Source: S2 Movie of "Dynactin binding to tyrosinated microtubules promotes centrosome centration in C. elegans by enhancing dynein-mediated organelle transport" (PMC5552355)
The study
The authors edit the genome of C. elegans to tag or alter dynactin, dynein and tubulin, deplete selected proteins by RNAi, and film early embryos to ask how dynactin's ability to bind microtubules contributes to what the motor dynein does there.

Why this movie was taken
It is part of the basic description of where dynein is found in early embryos. It shows one two-cell embryo, anterior to the left, dissected from its mother and mounted on an agarose pad at 20°C. The dynein heavy chain is tagged with GFP at its own gene (DHC-1::GFP, knock-in); the caption mentions no mutation or RNAi. This is the only marker: microtubules, DNA and membranes are not labelled separately. Single panel, shown in inverted grey, so darker means more GFP signal. Spinning-disk confocal, a single section near the cortex every 0.2 s, 147 frames, so about 29 s in all; no clock is printed. Playback 30 frames per second. Scale bar 10 µm.

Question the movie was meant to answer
Where in the early embryo is dynein found, and how does its signal behave over time?

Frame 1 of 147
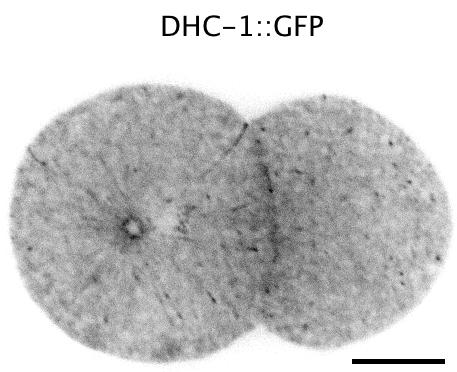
Cytoplasmic dynein walks toward microtubule minus ends, which in these cells are gathered mainly at the centrosomes. Working with dynactin, it helps position centrosomes and spindles, pulls on astral microtubules from the cortex and acts at kinetochores. In other work, dynein also rides growing plus ends, where dynactin's microtubule-binding p150 subunit helps recruit it. Here GFP on endogenous dynein heavy chain shows where the unperturbed motor sits, and sampling every 0.2 s should separate moving pools from stable ones.

The larger anterior cell, AB, meets the smaller posterior cell, P1. In AB, dynein encircles a centrosome, leaving its core weak, and faint tracks and short streaks fan outward, as expected for dynein on astral microtubules. A broken cluster of dynein lies about 5 µm away, on the far rim of a zone with only about 60% of the signal in AB's anterior cytoplasm. That zone is most simply a slice of the nucleus: in the zygote, dynein fills the spindle region only after the nuclear envelope breaks down (PMC9273622). AB is therefore probably still before breakdown and the cluster at the nuclear edge; without DNA or membrane markers, this is tentative. P1 shows scattered dots and no centrosome in this plane, so its stage is unclear. Dots may be plus ends seen end-on. Dynein is also enriched along the AB–P1 contact, and longer lines reach AB's edge. One frame cannot show which way any of it moves.

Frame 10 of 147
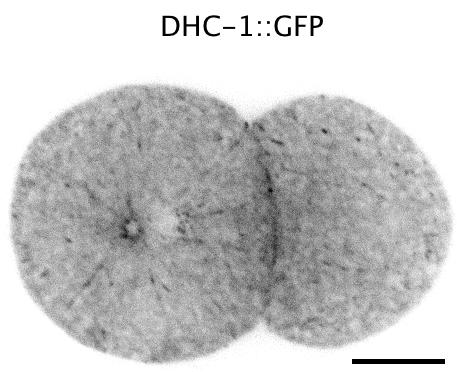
Dynein splits into fast and slow pools over these 1.8 s. In AB's cytoplasm, one short streak heading toward the contact creeps outward from the centrosome by about 1 µm before fading, roughly 0.7 µm/s. That direction and speed fit dynein carried on a growing microtubule plus end; walking toward the minus end would take the motor inward. Other streaks appear or vanish within a few frames, so their direction is uncertain and some probably leave the section. P1's dots are likewise replaced by others and by short streaks, suggesting microtubule ends pass through this plane.

The line at AB's outer edge vanishes within about a second, and the one near the furrow fades back toward the cortex, leaving a small focus. Dynein may be detaching, the microtubule shrinking or tilting away.

By contrast, dynein persists around the centrosome and along the AB–P1 contact, including one fixed focus. The cluster beyond the dynein-poor zone also stays and looks like separate dots, as could be expected for dynein held at points along a nuclear edge.

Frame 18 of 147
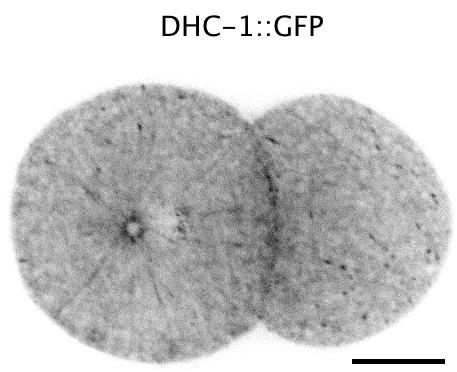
Dynein keeps moving outward along AB's microtubule array while its centrosomal pool stays in place, strengthening the plus-end reading. Beyond the dynein-poor zone, a short streak on the lower of two tracks advances toward the AB–P1 contact at roughly 1 µm/s, opposite to the expected minus-end walk and near the 0.73 µm/s reported for plus ends growing at the periphery of centrosomes in early embryos (PMC5437269). Away from the contact, one astral track now reaches closer to AB's edge, and a focus appears within 0.4 s along another faint track. That focus could be dynein loading onto an end, or an end entering the section.

In P1, a streak near the furrow, densest at its contact-facing end, brightens, creeps slightly toward the contact, then dims. Another bright spot stays nearly still after appearing, perhaps because its microtubule is paused or steep to the plane.

The contact keeps its dynein but looks more beaded and diffuse; local exchange or membrane tilt could explain this. The cluster at the probable nuclear edge persists, with no clear mitotic progression.

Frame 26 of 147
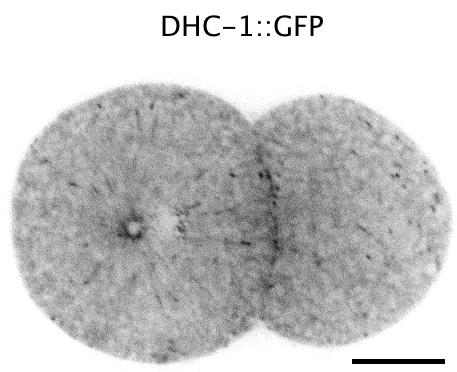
Dynein keeps travelling outward at microtubule ends, and some of these ends appear to be reaching the cortex. On AB's lower track, the streak strengthens and advances about 0.9 µm toward the contact in 1.6 s, slowing after an early step. It keeps a faint trail toward the centrosome, as expected for dynein densest near a growing plus end. In P1, a streak creeps toward the contact at a similar 0.5–0.6 µm/s, while the nearly still spot beside it disappears.

At AB's anterior edge, the long astral track fades and leaves a small focus at the cortex. The plus end may have arrived there, with the microtubule then shrinking or tilting away.

Dynein along the contact sharpens into discrete foci, and another focus appears on its AB side. The foci could be arriving ends or cortical clusters, and a flatter view of the membrane may contribute. The centrosomal ring and the cluster at the probable nuclear edge persist, so AB shows no visible mitotic progression.

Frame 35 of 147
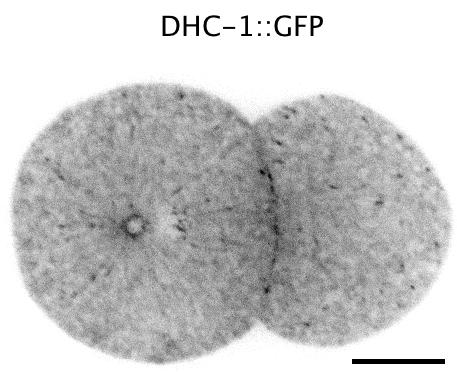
Dynein keeps turning over at microtubule ends in AB while its stable pools hold. The streak on AB's lower track dims within 0.6 s, still short of the contact, and only a weaker one appears behind it; the end may have entered catastrophe and shed its dynein, or tilted out of the section. Above it, two short streaks creep outward together at about 0.7 µm/s and round up into foci toward the end, so several ends grow at a similar pace. Toward the anterior, dynein newly lines an astral track pointing at a near-cortical focus.

At the contact, the AB-side focus vanishes within 0.6 s, favouring a transient end over a stable cortical cluster. By contrast, the paired foci on the contact persist, and a focus lower down intensifies and then stays put, as expected for dynein held at the cortex. In P1, new oblique streaks gather near the furrow, and another spot appears and stays still for 0.8 s.

The centrosomal ring and the cluster at the probable nuclear edge show no clear mitotic progression.

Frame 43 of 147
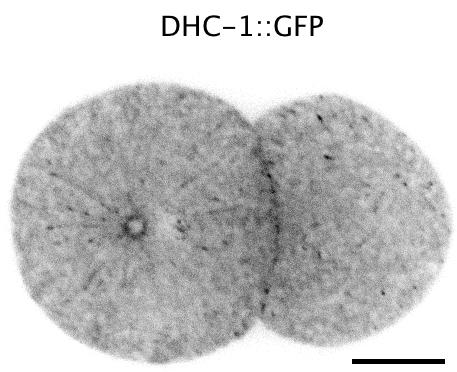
Dynein now marks whole astral microtubules as well as their ends, mostly on AB's anterior side. The focus there creeps about 0.9 µm outward in 1.6 s (roughly 0.6 µm/s), and a faint line behind it now runs back almost to the centrosome. This fits a growing plus end with sparser dynein along the lattice, though part of the line may simply have entered the section. Two oblique tracks lower in AB are clear together for under a second, and one of them remains. Toward the contact, two new foci below the dynein-poor zone drift outward slowly.

In P1, a streak draws up to the contact, brightens beside it and then dims, suggesting ends also arrive from P1's side; dynein may unload there or the end may shrink. Farther away, one streak intensifies at its edge-facing tip, and another appears within about 0.4 s.

The upper contact foci weaken, so they are less stable than I inferred, while the lower focus remains in place. The centrosomal ring and the cluster at the probable nuclear edge persist.

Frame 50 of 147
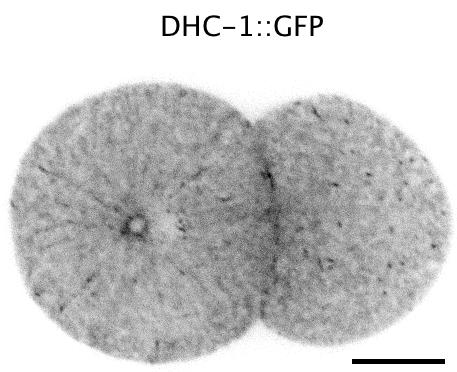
Dynein continues to ride outward on AB's astral array, while its contact pool proves more exchangeable than I thought. The anterior focus advances about 1.4 µm toward the cortex in 1.4 s, faster than before, and still has a faint track behind it, strengthening the growing-plus-end reading. A short streak also moves toward the contact at roughly 0.7 µm/s. Lower in AB, dynein newly marks an oblique track and a focus further out on the same line, nearer the cortex, perhaps because that microtubule has entered the section.

At the contact, the lower focus disappears within about 0.8 s, so it was not the lasting cortical cluster I proposed. The upper foci strengthen again, and dynein accumulates on their AB side, possibly from arriving ends or local cortical recruitment.

In P1, the streak near the outer edge creeps outward and dims by about a third without being lost, another nearer the contact disappears, and a new one appears and stays put. The centrosomal ring and the cluster at the probable nuclear edge persist.

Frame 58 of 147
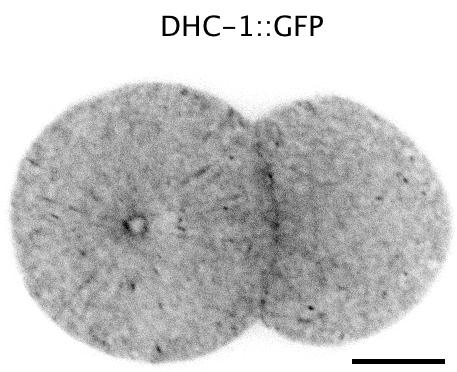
Dynein keeps travelling outward in AB, and its best-tracked end is now close to the cortex. The anterior focus advances about another 1.1 µm in 1.6 s (roughly 0.7 µm/s) while the track behind it fades, so lattice-bound dynein seems less persistent than the end pool, although tilt could also hide the track. The streak heading toward the contact keeps about the same pace but thins into a faint line; an upper one creeps at only about 0.4 µm/s with dynein trailing behind it. At AB's lower edge, a focus brightens within 0.6 s and itself moves toward the cortex at about 0.4 µm/s, probably another growing end.

Along the contact, dynein forms a finer, more continuous line, with beads developing midway while the upper focus persists. The overall enrichment therefore outlasts many individual foci. P1 loses most of its central spots, but one near the lower furrow appears and brightens in place, probably an end steep to the plane.

The foci on the far rim of the dynein-poor zone briefly resolve into a row facing the centrosome, as could be expected for dynein along a nuclear edge. The centrosomal ring persists, with no clear mitotic progression.

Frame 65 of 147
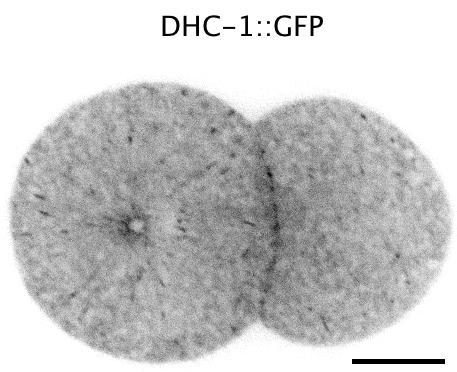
Dynein delivery continues along AB's array, and the best-followed plus end now reaches the anterior cortex, slowing to about 0.5 µm/s. Below it, another dynein streak advances outward at roughly 0.8 µm/s. The upper streak heading toward the contact moves about 1 µm in 1.4 s, trailing a faint line. The focus beneath that streak instead stalls for about a second and then fades, while a fresh streak appears within 0.4 s closer to the contact. This is more likely another end entering the section than a sudden jump.

The focus that had been nearing AB's lower edge stretches along its line of travel and disappears, so any cortical capture there was brief. In P1, the bright spot near the lower furrow fades as a short streak resolves beside it.

Around the centrosome, dynein changes from a compact ring to a more spiky halo, perhaps because more dynein now occupies the inner astral microtubules, though slight axial drift could do the same. The contact briefly broadens, then resolves into a beaded line with its upper focus still present. The row of foci at the probable nuclear edge holds its position.

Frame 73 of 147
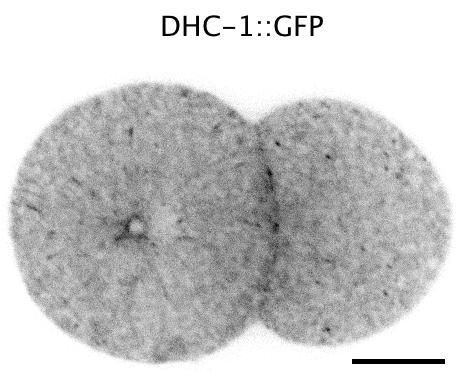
Dynein keeps riding growing microtubule ends toward the cortex on both sides of AB. The lower anterior streak advances about 1.3 µm toward the edge in 1.6 s (roughly 0.8 µm/s), while the upper end that had reached the cortex fades there. On the contact side, the streak creeps only about 0.4 µm/s and dims as it nears the membrane, so growth there is probably slowing or dynein is coming off. A focus on the contact just ahead of it sharpens before the streak arrives, arguing for separate cortical recruitment rather than delivery by this end.

In the last 0.4–0.6 s, dynein around the centrosome gathers into thick spurs, the row beyond the dynein-poor zone becomes one focus plus a short streak, AB's lower tracks fade, and P1 gains several spots. Such widespread, abrupt change could partly reflect a small focus shift, so it is weak evidence for mitotic progression. The contact remains enriched, and its upper focus persists.

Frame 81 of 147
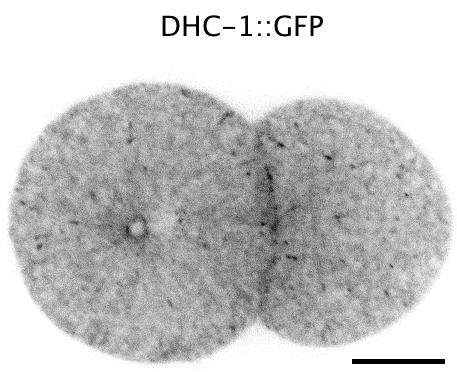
Dynein at a growing end now accounts for part of the row beyond AB's dynein-poor zone. The short streak there condenses into a focus that travels outward, away from the centrosome, at about 0.9 µm/s, so this lower element was not a fixed part of the nuclear edge; the neighbouring focus stays put.

Toward AB's anterior edge, the lower streak advances about 1.2 µm (roughly 0.75 µm/s) and dims near the cortex. The middle end heading for the contact slows to about 0.3 µm/s and sharpens into a focus about 1 µm short of it, so growth has slowed without losing dynein as I had suggested. An upper streak brightens, advances about 0.5 µm toward the contact, then disappears.

The centrosomal spurs recede into a compact ring within about a second, so they did not mark lasting mitotic change. The contact's upper focus persists. In P1, a streak beside the contact appears and brightens in place, perhaps a paused end.

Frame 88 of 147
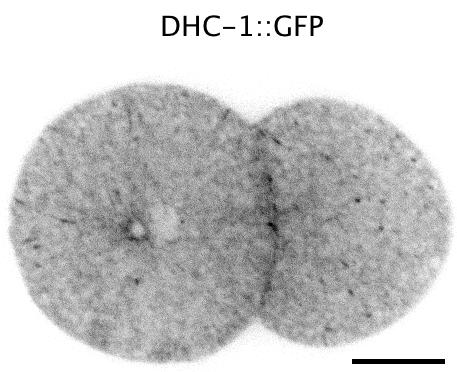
Dynein on a growing end now reaches the AB–P1 contact. The middle AB focus barely moves for about 0.4 s, then advances roughly 0.7 µm over the next 0.8 s, meeting the cortical focus already there. Its trailing track then fades while dynein at the meeting point stays strong. The motor is probably held at the cortex as the lattice signal is lost or tilts away, though handover between the two pools cannot be resolved.

From P1's side, one streak extends up to the contact, and another near the furrow creeps toward it before dimming into a line; a lower one is lost within a second. In anterior AB, a streak on the centrosomal track moves outward at about 0.7 µm/s. Below the centrosome, a new dynein spot brightens almost in place, perhaps an end steep to the plane.

The focus I had followed outward beyond the dynein-poor zone fades, while its unidentified neighbour persists. The centrosomal halo thickens again without clear mitotic progression.

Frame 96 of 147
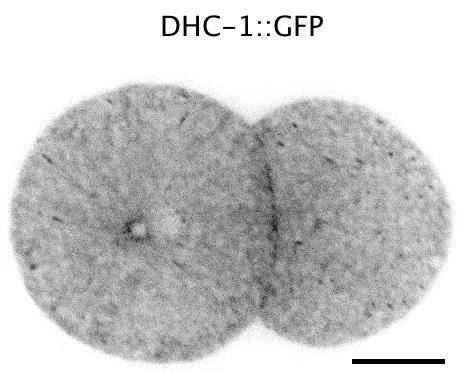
Dynein delivered to the AB–P1 contact proves only a short-lived concentration. The focus where the AB end met the cortex stays strong for about another second, then spreads within about 0.4 s into a beaded line along the contact. The upper focus also elongates and weakens, so I overstated its stability. Dynein may be detaching or redistributing along the membrane as the microtubule end is lost, although tilt could contribute; enrichment along the whole contact outlasts its foci.

In AB, the streak on the anterior centrosomal track moves another 0.9 µm outward (roughly 0.6 µm/s), still matching a growing plus end. A long dynein-marked line toward AB's upper edge persists for about 1.4 s and then fades, so some lattice labelling lasts longer than a flicker. The spot below the centrosome disappears.

In P1, one streak brightens and stays in place, and a new focus with a faint tail appears nearer the contact, probably an end entering the section. The centrosomal ring persists, while the dynein-poor zone becomes less distinct, possibly through slight focus drift.

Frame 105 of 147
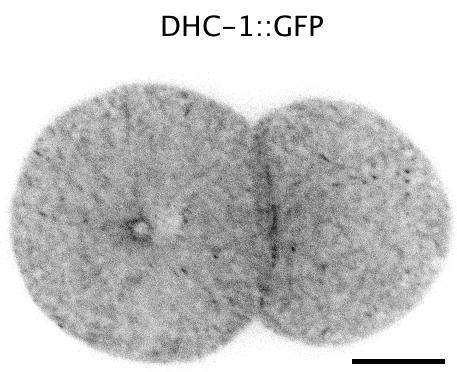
Dynein rides ends outward on both sides of the contact, while the contact's own pool concentrates midway along its length. In P1, the focus nearest the contact advances about 0.8 µm in the first second, briefly leaving a curved, dynein-marked track, then stops about 2 µm short, becoming compact before dimming. This fits a growing plus end that pauses, with lattice dynein fading first. The P1 streak I called stationary actually creeps toward the contact at about 0.4 µm/s and now trails a thin line.

In AB, dynein briefly marks the anterior track almost from centrosome to cortex while its streak approaches the edge and weakens; the streak above it advances at roughly 0.7 µm/s. Toward the contact, a streak below the centrosome becomes a focus and moves outward at about 0.5 µm/s, and another focus sharpens nearby.

The contact's central line strengthens without an end visibly arriving, suggesting local recruitment, though membrane tilt could contribute. The centrosomal pool persists.

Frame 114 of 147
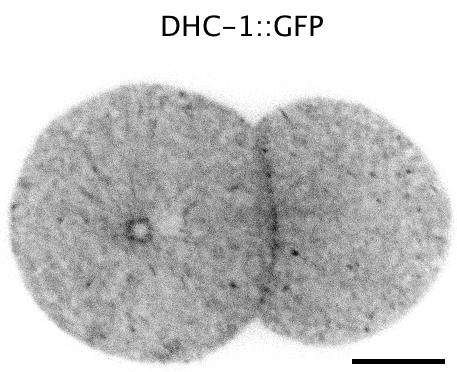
Dynein gathers where a P1 microtubule end stopped, and another end delivers its dynein to AB's cortex. The P1 focus about 2 µm short of the contact makes no further headway, yet from about the middle of this 1.8 s it brightens and trails a thin line back into P1. That line now points toward the lower furrow, whereas the curved track that led the focus here came from the opposite side. A second end may therefore have arrived at the same place, or one microtubule swung round; dynein loading onto a single paused end is only one possibility. Closer to the furrow, a dynein focus appears on each side of the contact and then barely moves, so other ends may also be paused or steep to the plane.

In AB, the upper anterior streak completes its run to the cortex, shrinks to a focus there and is gone by about 1.6 s. The two foci that had been heading for the contact are lost, while dynein newly marks several anterior tracks and one running up from the centrosome, with a clearer ring at their base. The contact's central concentration thins into a beaded line, so that local enrichment was brief too.

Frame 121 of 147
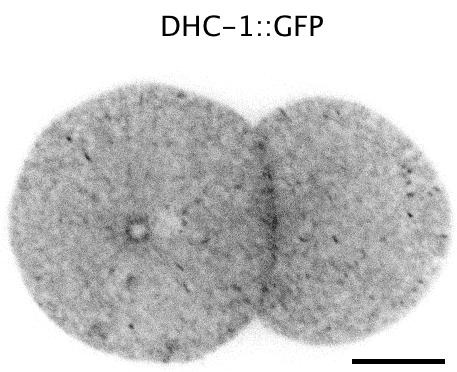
Dynein leaves the stalled P1 focus without its ever reaching the contact. Its trailing line shortens first, then the focus dims in place and is gone within about a second, so the build-up there was brief. Catastrophe is likely, although dynein could detach or the end, or ends, could leave the section. Two short P1 streaks appear farther from the contact than that focus and stay put.

In AB, the focus near the lower contact does creep toward it, at about 0.3 µm/s, stretching into a streak before fading. Dynein briefly marks long anterior tracks, then two compact foci appear on roughly one radial line and barely move for 0.2 s. They may be separate ends newly rich in dynein or entering the plane.

Near P1's posterior edge, a row of foci appears together, probably several ends crossing this section, though slight focus drift could contribute. The contact stays enriched, while the centrosomal ring persists but softens.

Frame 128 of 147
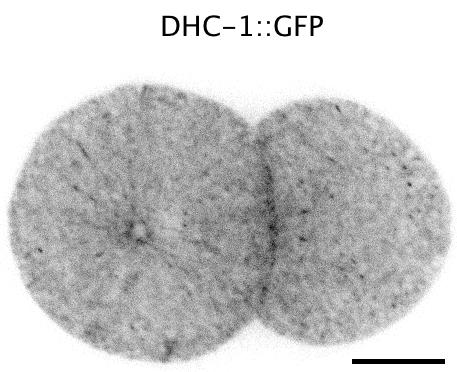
Dynein stays on growing ends in anterior AB while more of the astral lattice becomes marked. The inner of the two foci, which had only seemed still, lengthens and advances about 0.9 µm outward (roughly 0.65 µm/s); the outer one fades to a faint line within about 0.8 s, so these were probably separate ends. Below them, two new foci stay put, and only the one nearer the cortex remains distinct.

On the track running from AB's centrosome toward the lower contact, a streak stalls and fades while a thin line persists back to the centrosome, so here lattice dynein outlasts the end pool. At AB's upper edge, a short radial line appears at the cortex and stays about 0.4 s.

In P1, the posterior foci hold position for about a second before thinning, which suggests paused or steep ends more than a momentary focus shift. Two foci strengthen about 3 µm from the contact without visibly arriving. The contact's mid-length focus persists throughout, and centrosomal dynein becomes spiky again.

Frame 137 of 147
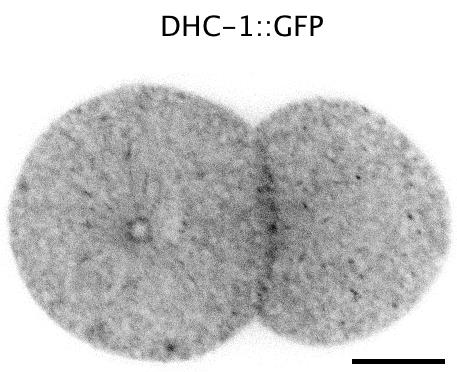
Dynein briefly lines whole astral microtubules and then leaves them, while its centrosomal and contact pools persist. In anterior AB, a continuous dynein track joins the leading streak back toward the centrosome within about 0.6 s, then fades to traces by 1.8 s. Another track links the far rim of the dynein-poor zone with the contact for about half a second. Loss by unbinding, shrinkage or tilt cannot be separated here. A streak above the centrosome barely moves for 0.8 s, probably on a paused end.

The contact's mid-length focus strengthens while its surroundings break into clusters, so local dynein retention can outlast an individual track. At AB's lower edge, an irregular dynein patch condenses into one focus without moving away, perhaps a captured or steep end. In P1, a posterior focus stays nearly still and others appear.

The centrosomal halo tightens into a clean ring. The dynein-poor zone briefly looks rounder, with foci fixed on its rim, as expected for a nuclear edge, though slight focus drift could contribute.

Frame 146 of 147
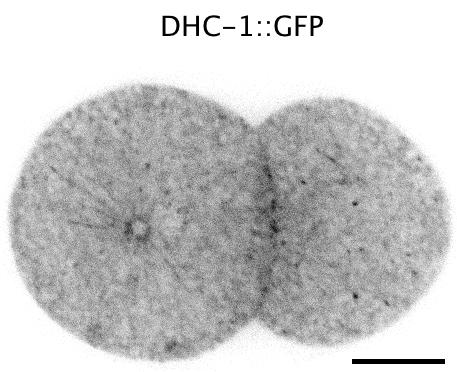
Dynein's lattice labelling shifts around AB's array. The tracks above the centrosome lengthen briefly and then fade, while within about the last 0.6 s long tracks line up toward the anterior, where the centrosomal ring also thickens. One track nearly reaches the cortex. This change is too recent to tell dynein binding from microtubules entering the section.

In P1, a dynein spot rounds up in place and stays for the whole 1.8 s, and a second holds still after appearing, so some ends are probably paused or steep. A new oblique track appears above them. At AB's lower edge, the compact focus spreads back into a patch, which favours a cortical cluster over the captured end I suggested. The contact's mid-length focus persists as another strengthens beside it. The nuclear-rim foci weaken.

Over about 29 s, dynein keeps a lasting centrosomal and contact enrichment, and one focus on AB's outer cortex has also held its place throughout, while dynein at outward-moving ends and along tracks turns over within seconds. The dynein-poor zone has become shallower, from about 60% to 80% of the cytoplasmic signal. Slow focus drift across an off-centre nucleus or falling contrast would do this as well as dynein entering, so AB shows no clear mitotic progression.

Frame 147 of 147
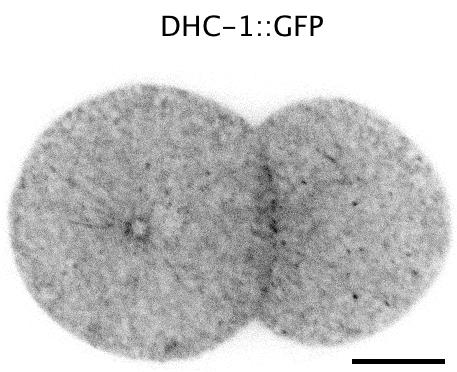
Dynein's distribution holds essentially steady over this last 0.2 s, in which an end growing at about 0.7 µm/s would advance only 0.14 µm, too little to judge. The lower anterior track in AB stays lined with dynein up to the centrosomal ring, while the upper one looks fainter toward the cortex. That could be unbinding or tilt, but one frame's dimming is within the flicker. P1's two stationary spots, its oblique track and the contact's mid-length foci all stay in place, as does the dynein patch at AB's lower edge.

The persistence of these foci while tracks vary fits the movie's overall pattern: lasting enrichment at the centrosome, the contact and one site on AB's outer cortex, with faster turnover at microtubule ends and along the lattice. The outward movement probably reflects dynein associated with growing plus ends, but microtubule polarity and force production were not measured here.

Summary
Cytoplasmic dynein normally walks toward microtubule minus ends, but growing plus ends can also carry it outward. In this two-cell embryo it keeps lasting pools around AB's centrosome and along the AB–P1 contact, and one focus on AB's outer cortex stays in place throughout, while moving foci and tracks turn over within seconds. Between about 7 and 13 s, a dynein focus in AB moves to the anterior cortex at 0.4–1 µm/s, then fades; another makes the same journey by about 22 s. A third meets a focus on the contact at 17.4 s, and the combined signal spreads into a beaded line by 19 s. In P1, a focus stops about 2 µm short of the contact, brightens around 22–23 s as its trailing track changes direction, and is lost by 24 s. Dynein also lines astral tracks for roughly half a second to two seconds, most obviously in anterior AB near 8 s and at the end. The outward direction and speed suggest growing plus ends (EBP-2 comets move at about 0.73 µm/s at the periphery of centrosomes in early embryos, PMC5437269), although microtubules are unlabelled. AB's dynein-poor zone fits a nucleus before envelope breakdown; no clear mitotic progression follows, and P1's stage is unknown.

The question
The movie answers partly. It clearly shows dynein around AB's centrosome and along the contact throughout (frames 1, 43, 81, 114, 147), and in moving foci, stationary foci and faint tracks in the cytoplasm and near the cortex. The bulk enrichments last about 29 s, but individual contact foci come and go (frames 88–96). Outward movement is clearest in anterior AB (frames 43–65). Plus-end and lattice binding are strong inferences, since only dynein is marked. The foci on the rim of the dynein-poor zone may be nuclear-envelope dynein, but this is not established, and one rim element moved away (frame 81). Kinetochores are unlikely, because dynein enters the spindle region only after envelope breakdown in the zygote (PMC9273622). One section cannot separate unbinding from tilt, and dynactin's contribution was not tested.

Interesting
1. Contact dynein sometimes strengthens without a visibly arriving end (frames 96–105). The cortex may recruit dynein locally, perhaps through anchoring proteins. My confidence is low to moderate, because ends could arrive out of plane. Photobleaching the contact with microtubules labelled, with and without brief depolymerisation or anchor depletion, would test it.

2. A stalled P1 focus brightened before it vanished (frames 105–121), but its trailing track had swung by nearly 60°. A second end may have arrived there, one microtubule may have pivoted, or a paused end may have loaded dynein before catastrophe. This is one event, so confidence is low. Two-colour imaging of tubulin, EBP-2 and dynein over many ends would show which, and p150 mutants would test dynactin's role.

3. AB's centrosome ends about 0.6 µm nearer the contact, and the dynein-poor zone shifts about 0.5 µm the same way, while the cell's outline barely changes. Centrosome and nucleus may move together under a pulling imbalance, though drift through the section could contribute. Confidence is low over 29 s. Longer volumetric imaging with centrosome and nuclear markers, plus laser cutting of astral microtubules, would test it.

